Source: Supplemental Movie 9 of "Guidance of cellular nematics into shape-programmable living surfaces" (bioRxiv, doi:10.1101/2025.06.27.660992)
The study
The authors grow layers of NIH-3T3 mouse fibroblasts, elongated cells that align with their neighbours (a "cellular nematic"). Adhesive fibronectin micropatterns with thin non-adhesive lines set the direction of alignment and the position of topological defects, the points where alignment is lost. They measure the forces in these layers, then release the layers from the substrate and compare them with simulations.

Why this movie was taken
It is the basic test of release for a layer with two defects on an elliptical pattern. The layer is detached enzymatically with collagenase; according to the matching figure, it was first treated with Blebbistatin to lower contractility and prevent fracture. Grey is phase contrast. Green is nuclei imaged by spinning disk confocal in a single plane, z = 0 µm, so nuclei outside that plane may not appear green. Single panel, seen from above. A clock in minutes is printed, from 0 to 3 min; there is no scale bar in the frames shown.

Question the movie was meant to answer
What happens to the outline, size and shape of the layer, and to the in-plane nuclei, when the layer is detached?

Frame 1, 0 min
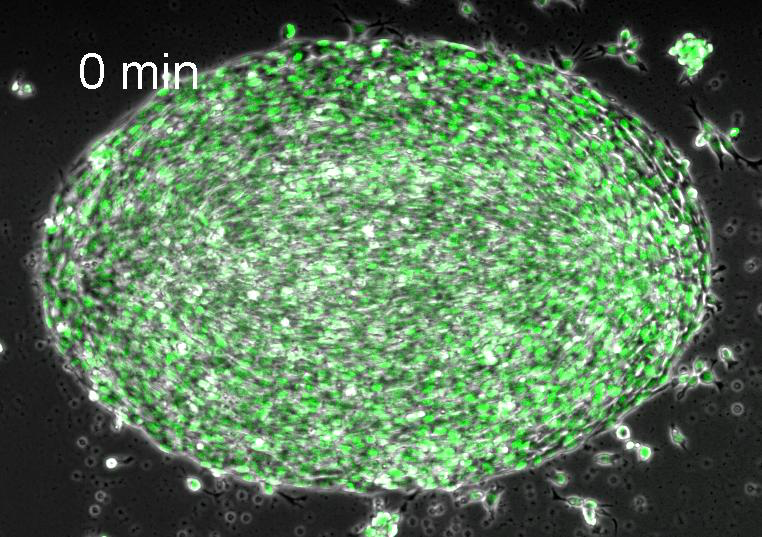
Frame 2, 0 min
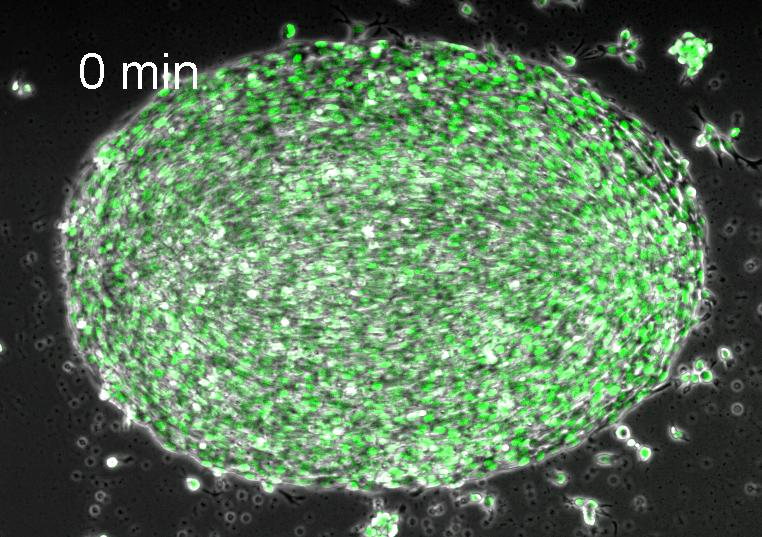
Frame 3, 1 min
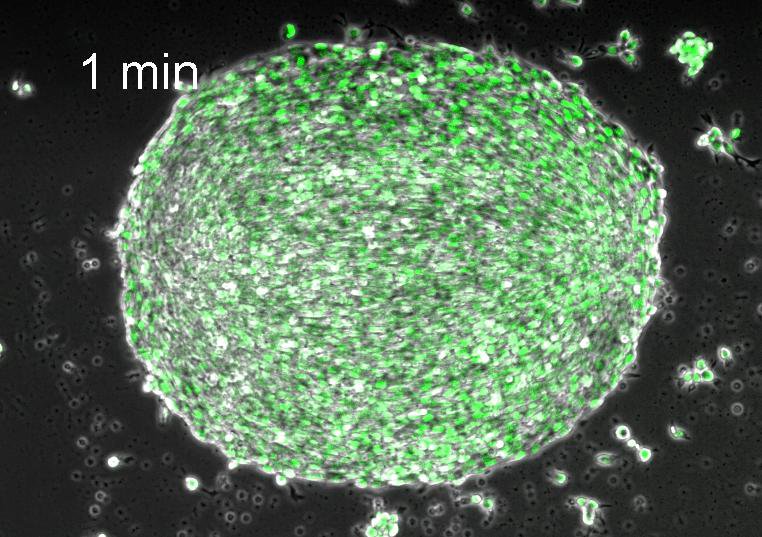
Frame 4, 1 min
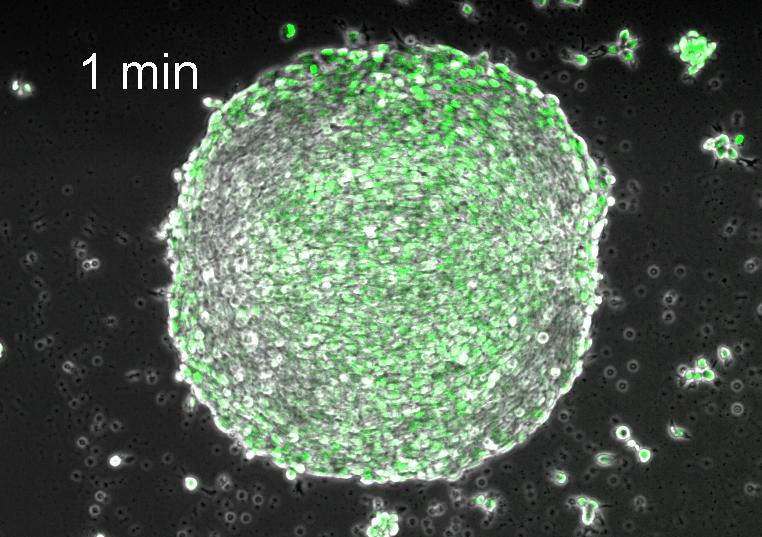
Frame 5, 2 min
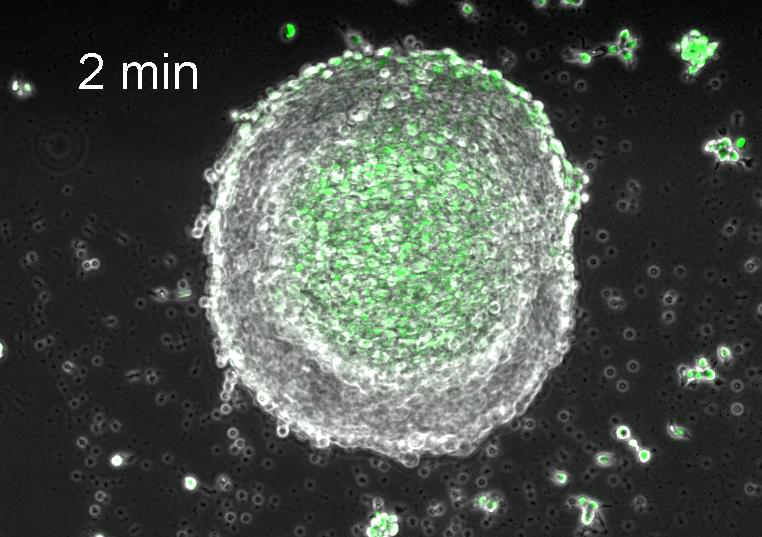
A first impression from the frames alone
The released sheet shortens almost only along the original cell axis, turning the ellipse circular and then reversing its elongation. Seen: the long axis falls by about a third by frame 4 while the short axis hardly changes, giving a near-circle; in frame 5 the outline is longer across the original axis. The central tissue does not narrow across its cells. Inference: the shape change is written by the nematic field (stress or stiffness along cells). A rim purse-string or isotropic shrinkage would not reverse the aspect ratio. Late flank adhesion or tilting of the ends out of plane could contribute, because frame 5 already contains bending.

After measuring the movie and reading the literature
Freed cell sheet shortens along its cells
When an oval sheet of aligned fibroblasts is freed from its dish, its middle shortens strongly along the cells and hardly changes across them, so the oval briefly becomes round and then slightly reversed before folding into a bowl, and in the one sheet whose cells ran the short way the middle shortened the short way; the paper already reports this.

A sheet of aligned fibroblasts that pulls mainly along its cells should, once freed, shorten along the cells rather than along whichever axis of the sheet is longer. This movie and its companions agree, and the paper says so. Two limits come first: only one opened sheet has cells running the short way, and no z-stack lets tilt be removed.

The observation holds. From frame 1 to 4 midline length drops from 688 to 442 px (-36%) and width from 465 to 443 px (-5%), giving a circle; in frame 5 the ratio is 0.89. Texture in the middle of the sheet shows real tissue strain: 0.59-0.65 along the cells and 1.02 across by frame 5, by a method that recovers known warps within 0.003. The reversal is brief, 348 by 290 px by frame 7, and in frame 5 most of the rim has left the focal plane, so that step includes tilt.

The decisive comparison is S19, where cells run along the short axis. Its centre reaches 0.43 along the cells and 1.05 across by frame 14, and 52 of 61 patches shorten within 30 degrees of the local cells against 4 of 61 for the long axis. S11, S15 and S17 also shorten along the cells (0.55, 0.52, 0.48), but their central cells lie along or within 13 degrees of the long axis, so they discriminate weakly. S13 adds one usable interval.

Some results go against a stronger claim. Tilted patches in S9 follow the long axis more often than their own cells (only 4 of 14 nearer the cells), so the rule is shown for the mean axis only. The S19 outline shrinks 37% and 40% on its two axes while its rim folds; outline alone would have hidden the rule. In S9 the top edge barely moves through frame 5, so adhesion may delay narrowing there.

Seen: direction and size of strain. Untested here: whether tension or stiffness sets it. The paper's tension maps and laser cuts favour tension.

None of this is new. The text states contraction along the inter-defect axis, Fig. 5A draws ellipse, circle, reversed ellipse, and Fig. 5B is this movie. PMC13274700 reports maximal contraction along the director in the same cell line. The only residue is that central tissue does not narrow across the cells in 4 of 4 long tracks, whereas that study infers a negative Poisson ratio from outlines; different preparation could explain it.

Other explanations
1. Flanks still stuck, holding the width. Contributes in S9; about 10% as main cause. For: the top edge stays within 8 px through frame 5 (38 to 46) while the ends move about 135-140 px. Against: in S19 all edges retract together and central tissue still keeps its across-cell width.
2. Ends tilting out of plane. About 5% as cause. Against: in frames 2-4 end-rim nuclei stay in plane while central texture shortens about 20% from frame 3 to 4. It does contribute to the frame-5 reversal.
3. Geometric long-axis contraction. About 5%. Against: S19 central tissue and patches. For: the S19 outline loses 37% on its long axis, and tilted S9 patches follow the long axis more than the local cells; only one sheet decides.
4. Rim purse-string or isotropic shrinkage. About 3%. Against: across-cell strain near zero in the interior.
5. Direction-dependent stiffness with isotropic contraction (a different cause of the same pattern): about 10%, not separable here.
6. Image artefact. Under 2%: background debris stays put and known warps are recovered.

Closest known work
Source preprint 10.1101/2025.06.27.660992 (opened): same movie, same conclusion.
Nearest other paper: PMC13274700, 'Actuation of Cell Layers in Three Dimensions' (opened): also NIH-3T3; detached sheets contract most along the director (0.70 against 0.49 across) and the source is cited as concurrent and consistent. Differs: mechanically peeled overgrown sheets on PDMS, final outline measured, large contraction across the cells (2D Poisson ratio -0.58). What is left: only the local across-cell strain measured here.
Huang et al. 2025, Adv Mater, 'Cell-Sheet Shape Transformation by Internally-Driven, Oriented Forces': from that paper's reference list only; not opened, not found by search.
PMC10019763, 'Crisscross multilayering of cell sheets': search result only, not opened.

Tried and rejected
Outline alone as the strain measure: rejected, because in S19 it shrinks nearly equally on both axes. Flank adhesion as the whole cause: rejected on S19. Claim that every patch shortens along its own cells: dropped after a check (4 of 14 tilted patches in S9). Use of S17's centre as a strong test: dropped, its cells lie only 6-13 degrees off the long axis. Late S9 strain (frames 6-11): not used, channels disagree. S13 beyond frame 3: rejected, low correlation. S11 outline not segmented (ends cropped at the start); its centre was tracked instead. S13 and S15 outlines after about frame 20: unreliable segmentation.

